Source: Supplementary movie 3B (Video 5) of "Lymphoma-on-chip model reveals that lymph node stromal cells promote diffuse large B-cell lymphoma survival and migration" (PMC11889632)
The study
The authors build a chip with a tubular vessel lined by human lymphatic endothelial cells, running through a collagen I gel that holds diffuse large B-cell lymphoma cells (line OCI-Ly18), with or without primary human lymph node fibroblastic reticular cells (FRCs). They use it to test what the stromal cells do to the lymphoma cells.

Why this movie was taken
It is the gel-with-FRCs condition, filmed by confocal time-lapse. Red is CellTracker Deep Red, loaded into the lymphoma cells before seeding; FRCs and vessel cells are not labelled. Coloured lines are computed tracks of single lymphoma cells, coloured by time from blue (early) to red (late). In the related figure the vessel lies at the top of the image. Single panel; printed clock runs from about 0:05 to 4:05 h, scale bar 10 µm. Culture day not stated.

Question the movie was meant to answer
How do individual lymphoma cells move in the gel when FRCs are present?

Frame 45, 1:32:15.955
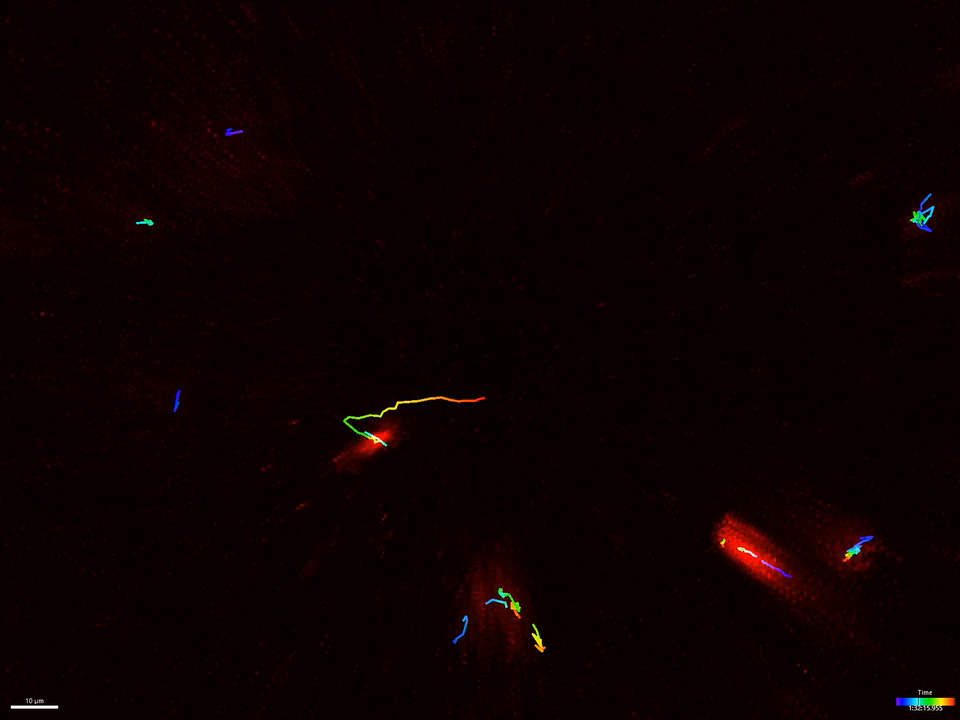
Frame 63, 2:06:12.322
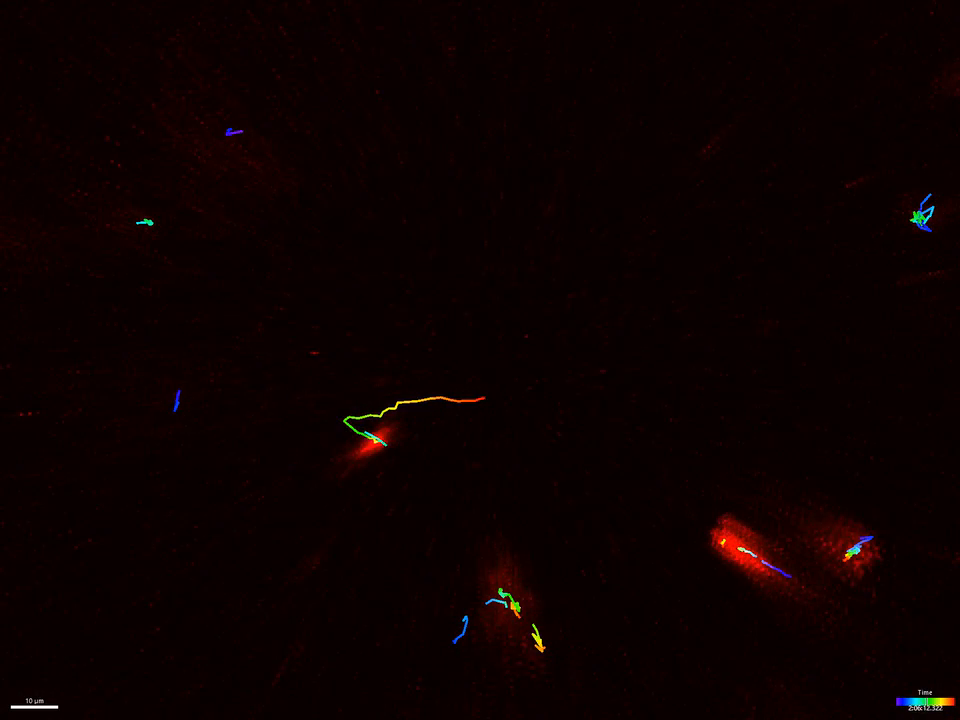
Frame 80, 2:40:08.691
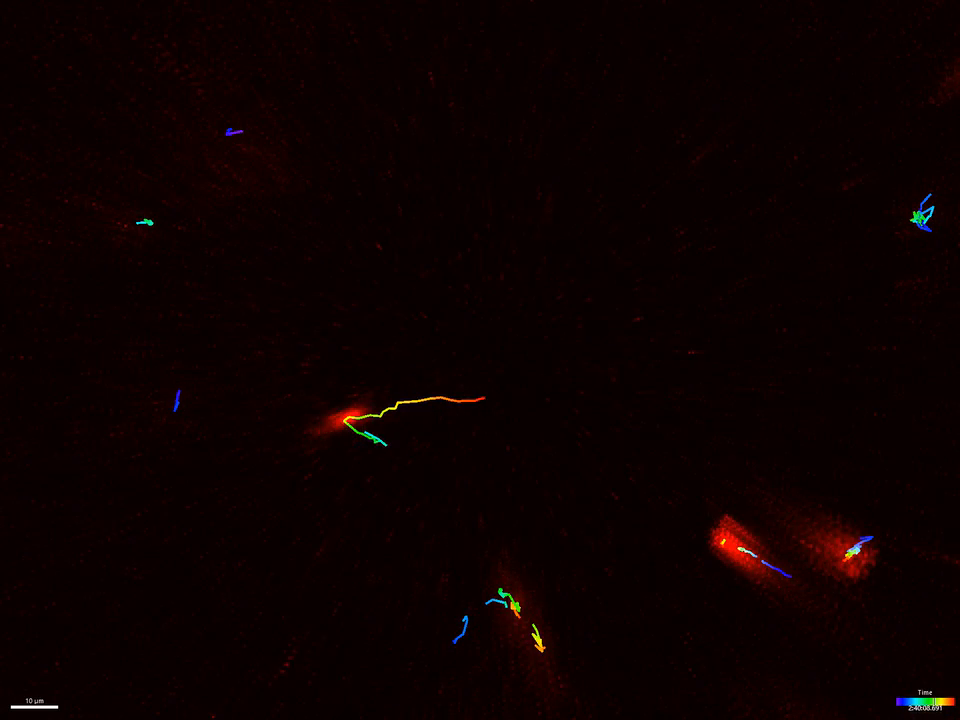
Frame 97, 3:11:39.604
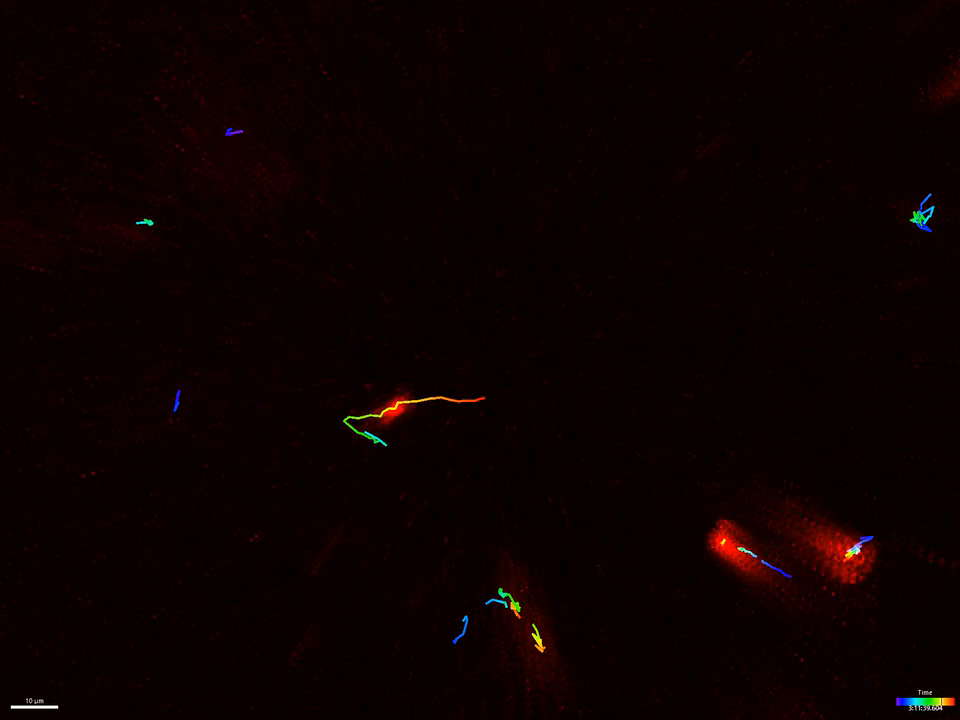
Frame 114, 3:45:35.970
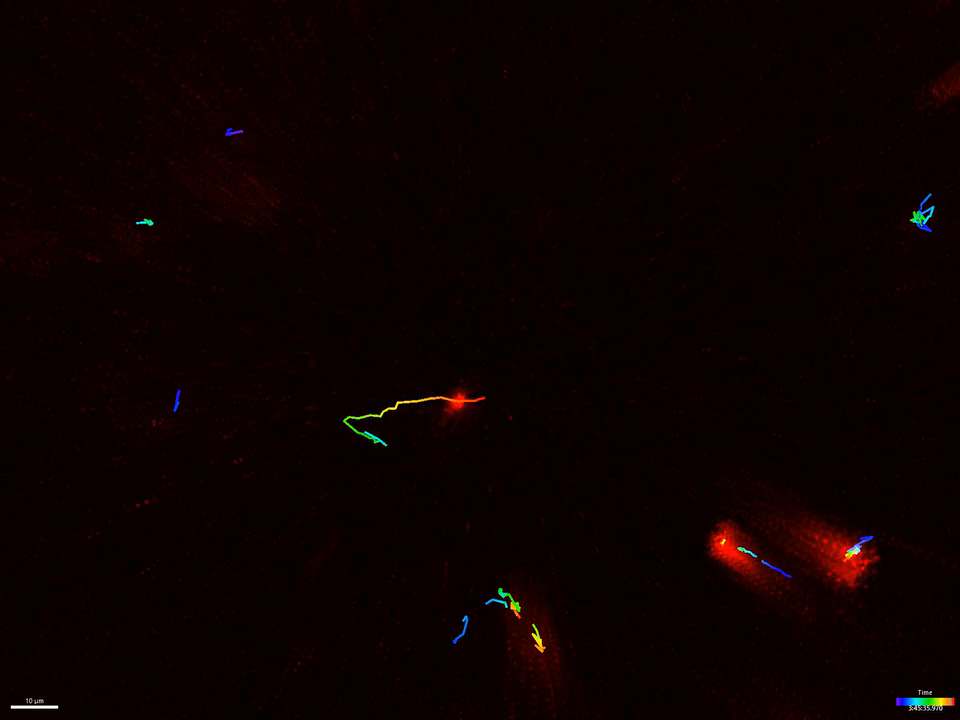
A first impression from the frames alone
The mover's two turns coincide with a neighbouring stromal cell exchanging one process for another. Seen here: outward run, reversal, then a straight run on a new heading. From the earlier companion-view notes: the cell moves out beside one process, turns back as that process thins, and then travels a few µm from a newer process that extends ahead of it. Known: FRC-wrapped fibres are thought to serve as lymphocyte paths in lymph nodes. Inference: the lymphoma cell may follow, or be towed by, a remodelling stromal process, so the path itself would be dynamic. Contact, cell identity and cause are unproven, and this is one pair of cells.

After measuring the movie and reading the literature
Lymphoma cell turns as stromal arm swaps
In one four-hour recording, one lymphoma cell doubled back at about the time the stromal arm beside it began to fade and another arm grew, and set off again around the time the old arm was lost, but with a single pair of cells the movie cannot show contact, which one leads, or cause.

What cannot be tested comes first: contact in depth, repetition in other pairs, and cause. The one test of order that could be run did not show the stromal arm changing before the cell. The finding is one pair of cells with two turns.

A lymphoma cell in a collagen gel with lymph node fibroblasts runs out, doubles back, then leaves on a new heading. The first reader proposed that its turns match a neighbouring stromal cell swapping one arm for another. The main movie shows only red, so I used its transmitted-light companion, with the same clock and cell; it holds 50 real time points, 5 min apart. The cell moves about 11 µm out by 100 min, 12 µm back by 155 min and 29 µm away by 245 min. The old arm is strongest at 95 min, fades during the return and is at background from 155 min. The new arm emerges near 105 min and levels off near 155 min. Masking the cell does not change this; empty gel and the no-fibroblast movie stay near background. Drift correction leaves the path intact.

Not all measurements agree. The outer old arm fades gradually, and one fit puts its second break at 175 min, so turn 2 is less firmly matched than turn 1. An angular kymograph lost the old arm earlier, by about 115-125 min. The new arm starts some 50 min before the final run, which begins 9-10 µm from its centreline and closes to 4-6 µm.

The joint change is unlikely by simple shuffling, 0 of 39 circular shifts, but the series are smooth and the link was chosen after viewing. One of three measured cells beside fibroblasts reverses, and none of four without; these are two fields, too few to compare conditions. Movement along stromal structure fits best. Pull through the gel, chance, and the lymphoma cell deforming the arm remain possible; simple attachment to the outer arm is less likely, since the cell leaves it at 125-145 min.

Fig. 4E draws this track and outlines the stromal cell as an FRC at the end point only. Figs 2, 3 and S1 are fixed stains. The passages read do not mention arm turnover. Miyazaki 2019 already shows carcinoma cells travelling and reversing on fibroblast arms in collagen. What is left is a timing coincidence in one lymphoma-stromal pair: a lead for two-colour 3D imaging, not a result.

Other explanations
1. Passive towing or gel pulled by the stromal cell, about 22%. For: the cell returns towards the stromal body as the process fades. Against: at 125-145 min it leaves the outer remnant by 4-7 µm. Local gel movement could not be measured, so this stays open.
2. Chance coincidence of an independently motile cell, about 20%. For: n = 1, two turns, chosen after viewing, second match weaker. Against: 0 of 39 shifts and about 1-5% chance match, both with the limits stated.
3. Reverse cause, the lymphoma cell deforms the process or both respond to a third cue, about 10%. For: the process is darkest while the cell moves out beside it and does not change first. Against: the new process grows 9-10 µm away.
4. Drift, perspective or masking artefact, about 3%. Against: the other cells drift one way; the drift-corrected path is unchanged, 11.5 and 29.4 µm; masking the cell leaves the old-process curve nearly identical.

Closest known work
Nearest: PMC6342997 (passages opened), Miyazaki 2019. Carcinoma cells migrate on long fibroblast protrusions in 3D collagen 'like trains running on a railway line', sometimes reverse, and leave at tips; integrin a5b1 and fibronectin. Same: tumour cells on fibroblast processes in collagen, with reversals. Left as new: a lymphoma cell beside a lymph node stromal cell, and reversals coinciding in time with loss of one process and growth of another, in 1 pair.
PMC7477119 (passages opened): breast cancer cells dragged by tethering to mobile osteogenic cells; same idea as the towing rival, different cells.
PMC4865483 (passages opened): review; most T cells appear to migrate along the FRC network; process turnover not described in the passages read. Its source, Bajenoff 2006 (PMC2692293), could not be opened.
PMC2933709 (abstract only): reticular network as lymphocyte pathway.
PMC11889632: the source.

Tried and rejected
Drift or perspective as cause of the turns: rejected. Contrast change caused by the red cell itself: rejected, masked curve nearly identical. Counting interpolated frames: rejected, only 50 time points. Process leads the cell: tested, not supported. Sharp loss of the whole old process at 155 min: not supported, outer part fades gradually. Fixed-pivot angular kymograph: diagonal seemed gone by 115-125 min, because the process shifts; this disagrees with the line search and shows that the date of loss depends on method. Row-by-row link tracking and process-tip tracking were too noisy. First lead-lag run returned no values, redone. Red-peak tracking in the main movie was corrupted by drawn tracks.

